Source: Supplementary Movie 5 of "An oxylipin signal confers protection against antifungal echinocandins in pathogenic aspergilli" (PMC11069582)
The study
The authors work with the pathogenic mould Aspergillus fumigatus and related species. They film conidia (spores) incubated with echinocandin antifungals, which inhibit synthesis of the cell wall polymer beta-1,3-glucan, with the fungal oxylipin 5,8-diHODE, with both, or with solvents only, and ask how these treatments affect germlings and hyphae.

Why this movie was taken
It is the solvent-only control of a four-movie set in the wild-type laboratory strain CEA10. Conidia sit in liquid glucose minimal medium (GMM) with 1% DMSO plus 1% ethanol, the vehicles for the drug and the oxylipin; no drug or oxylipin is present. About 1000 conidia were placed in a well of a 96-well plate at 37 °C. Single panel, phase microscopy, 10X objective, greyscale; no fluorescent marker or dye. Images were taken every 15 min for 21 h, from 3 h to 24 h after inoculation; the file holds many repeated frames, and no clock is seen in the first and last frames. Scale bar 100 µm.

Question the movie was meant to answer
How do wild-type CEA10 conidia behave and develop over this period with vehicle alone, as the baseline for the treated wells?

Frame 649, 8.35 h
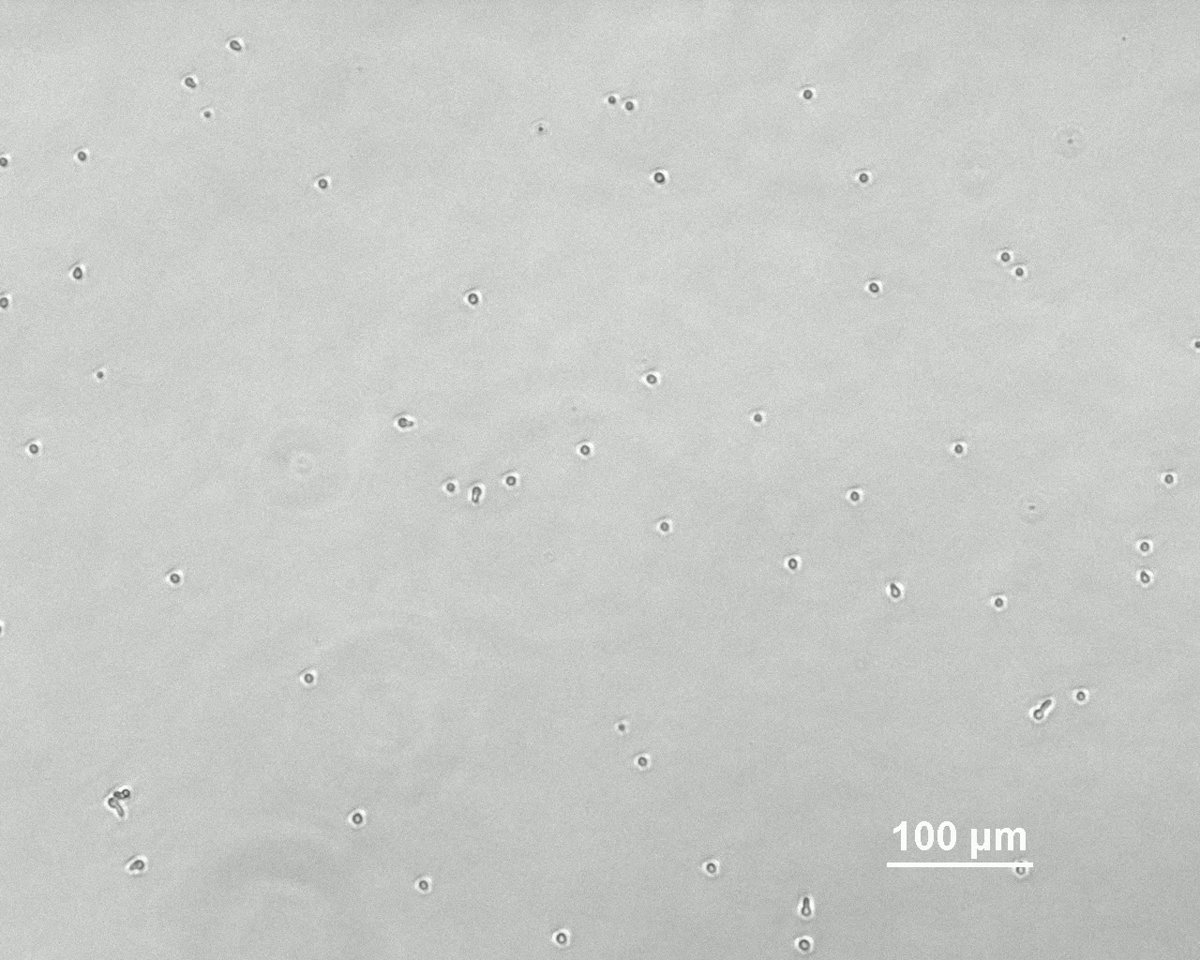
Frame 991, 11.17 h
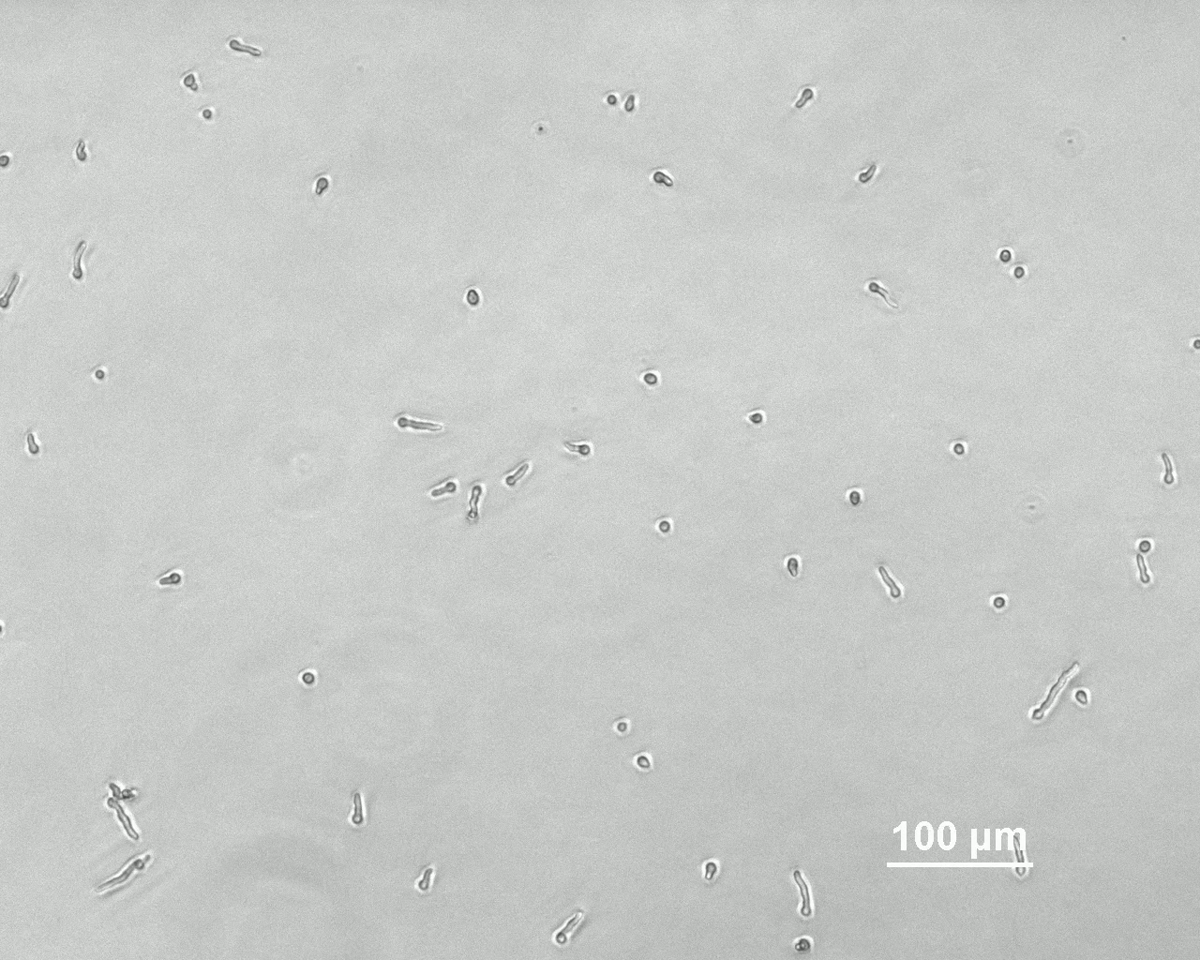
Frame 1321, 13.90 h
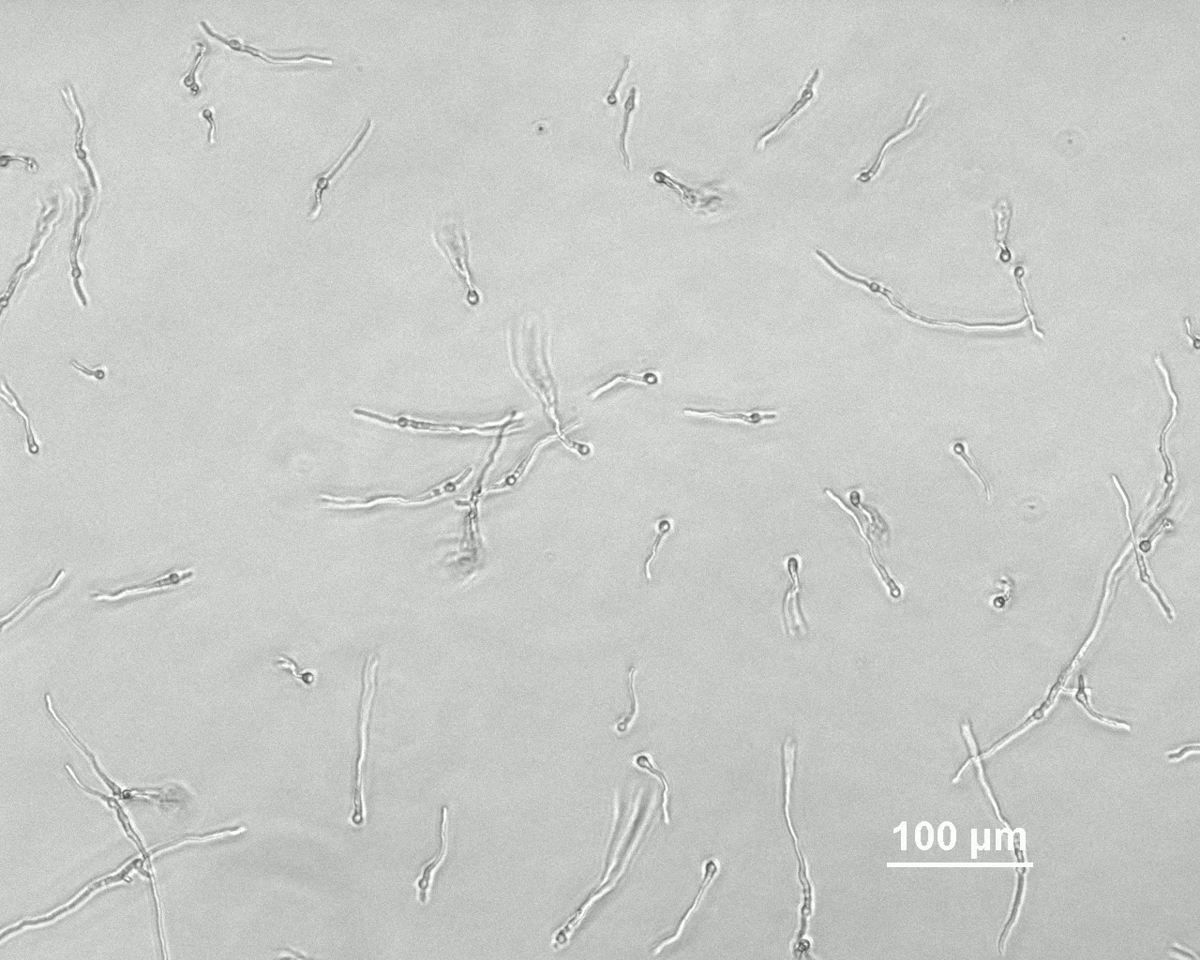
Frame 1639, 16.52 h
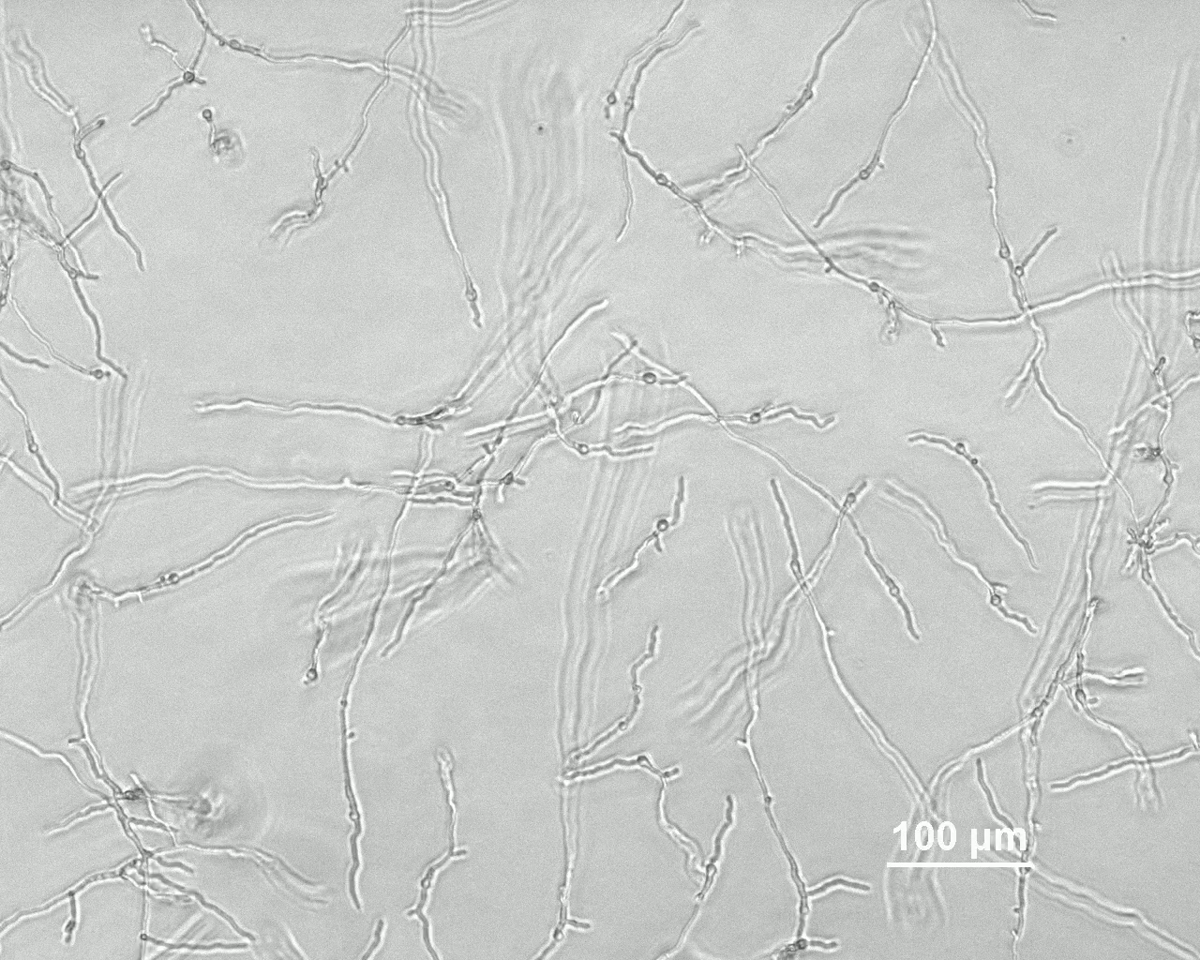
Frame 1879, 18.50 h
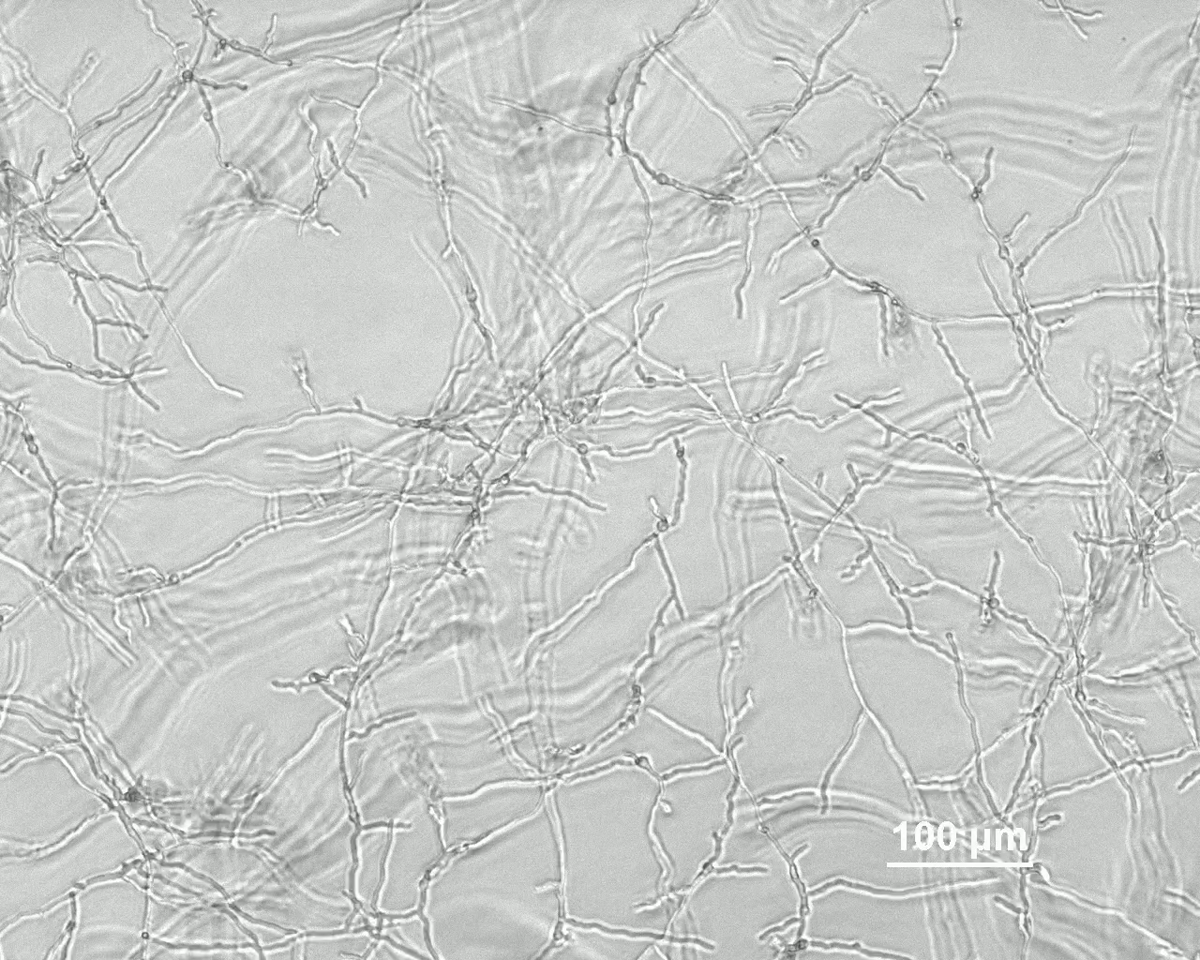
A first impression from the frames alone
Early and late germlings change pace together at about 11.5 to 13 h, as if a shared switch acts on the well. Seen: at 11.4 h several lower-right spores are round or only oval and the oldest tube is still slow. By 12.0 to 12.6 h most of these spores have a process and the oldest germling has a second tube. By 13.2 h both early and late tubes have lengthened sharply. The small neighbour that polarised only at about 11 h gains in about two hours roughly what the early isolated germling gained in nearly four. The notes explain acceleration by more cytoplasm feeding one tip, but that predicts a change set by each tube's own age or length. Coincidence in clock time across germlings of different ages points instead to a shared cue. Inference: candidates are medium conditioning (pH, CO2, a secreted signal such as an endogenous oxylipin), loss of ethanol by evaporation or use, or a warming stage. None is measured. In a treated well, a treatment could shift this switch rather than act on tips directly.

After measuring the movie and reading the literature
Mould germlings mostly speed up around twelve hours
In this one control well, 22 of 23 tracked germlings that had emerged hours apart grew more between 12 and 13 hours than in the hour before (19 of 23 at least twice as much), more together than tube length alone predicts, but it is not settled whether this is a sudden switch or smooth growth counted from a common start, and the cause is untested.

What could not be tested comes first. The films hold no temperature, medium chemistry, inoculum series or replicate well, so the proposed shared cue is untested. The rise also cannot be robustly told apart from smooth exponential growth in clock time: the fold gain per hour itself rises 1.59-fold (CI 1.07-2.38) at one threshold but 1.26-fold (0.85-1.93) at a stricter one.

What is seen: conidia of A. fumigatus do not germinate together, so if tubes simply speed up as they lengthen, the speed-up should be spread as widely as emergence. In this well it is not. Many germlings keep short, broad tubes from 11 to 12 h and then send out thin, fast ones, while spores still round at 11.75 h put out tubes at the same time. Of 23 germlings that emerged before 10.75 h, 22 grew more in 12-13 h than in 11-12 h, and 19 at least twice as much. At matched length speed rises from 5.5 to 13.1 um/h. The matched ratio is 1.92-2.54 over three analyses, above the upper limit of a length-only simulation each time. Breakpoints centre on 12.2 h with SD 0.77 h, against 1.18-1.44 h in that simulation.

What goes against a shared switch: length alone predicts speed best (0.65), then age (0.50), then clock (0.40). Clock only adds a little to length (0.69). Early germlings break at 11.7 h, late ones at 12.4 h. The oldest germling, which the first reader stressed, shows only a modest change. In the oxylipin well of the same strain the effect is weak and depends on threshold (ratios 1.33-1.69), and fits a smooth exponential. The caspofungin wells show no speed-up and no tight lysis clock. The Af293 wells cannot be tested.

My reading: a clock-time component beyond tube length is likely real in this one well (about 80%). Its simplest source is whole-cell mass growing since common wetting; a plate-wide change or a medium cue remain open.

The source paper does not report it. Fig. 2e shows this strain and medium at 16 h only, with longer hyphae in vehicle than in oxylipin. The nearest paper opened, PMC7825634, reports asynchronous germination with growth intrinsic to each conidium before tube emergence; the alignment of later tube speed is what is left as new. The cheapest next test is to track the two unpublished replicate wells and an inoculum series: a step that comes earlier at higher density favours a medium cue, and one fixed in time favours wetting or temperature.

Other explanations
1. Own length or age of each tube. Explains most variance, and as the main contributor is near certain. As the sole cause about 10%: fails the length-matched test at all thresholds tried in the main movie. In Movie 6 it is nearly sufficient (breakpoint SD 0.98, null 0.78-1.10).

2. Time since wetting inside each cell: whole-cell mass, swollen spore included, grows from a common start. About 40%. For: late emergers break at shorter length (21, 14, 11 um); a smooth exponential is not excluded at the stricter threshold and fits Movie 6 (1.15 and 1.05, intervals spanning 1). Against: specific growth of masked area rises from 0.59 to 0.78 per h and falls back, but the mask includes halo.

3. Plate-wide physical change (temperature, CO2). About 20%. For: weak rise in Movie 6 near 11.5-12.25 h. Against: much weaker there, absent in Movies 7 and 8, though the drug slows growth. Shared filming not proved: light changes correlate 0.48-0.56 among Movies 5-7, but 0.45 with Movie 1 and -0.32 with Movie 8.

4. Medium cue within the well (pH, oxygen, ethanol loss, secreted signal, oxylipin). About 20%. Nothing measures it. No significant position dependence of break time.

5. Tube shape or optics: broad dark to thin bright, or tubes tilted out of focus. Contributes; as sole cause about 10%. Width was not measured.

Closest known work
Nearest opened: PMC7825634. A. fumigatus CEA17 akuB-KU80 in minimal medium, filmed every 4 min for 24 h. Same: strongly asynchronous emergence (7 to 18 h). Differs: it analyses swelling up to first germ-tube emergence, with an exponential rate intrinsic to each conidium and independent of emergence time, in medium buffered at pH 7. It also reports that tube width depends on nutrients. Its intrinsic growth favours rival 2 or 1 over a shared cue. What is left as new: the speed-up of tubes after emergence lines up in clock time more than length predicts, in one well.

Not opened, abstract only: PMC9363317 (germination heterogeneity across Aspergillus), PMC5422543 (lipoxygenase speeds germination in A. fumigatus), PMC5766585 (tracking tool for Fusarium germination).

Slow early tubes followed by faster hyphae is established knowledge. My search was limited to open papers by title and abstract.

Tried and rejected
- Focus step or drift as main cause: not supported.
- Pure clock switch: rejected; length predicts best, age beats clock alone, older germlings break earlier.
- Length-only growth in the main well: rejected in three analyses.
- Step sharper than exponential: holds at one threshold, not at the stricter one; absent in Movie 6.
- Caspofungin lysis as a second sign of the same clock: average speed fell to about zero after 12 h, but arrest times of the 12 arrested germlings are spread (SD 1.53 h) and only 6 of 44 spores showed sudden contrast loss, 5 of them at 11-13 h.
- Spatial front: rho -0.03 in x and -0.29 in y, p=0.11.
- Shared plate run from light fluctuation: inconclusive.
- Checks gave no result (syntax error; no output); a check stopped part-way, after the breakpoint and position results.

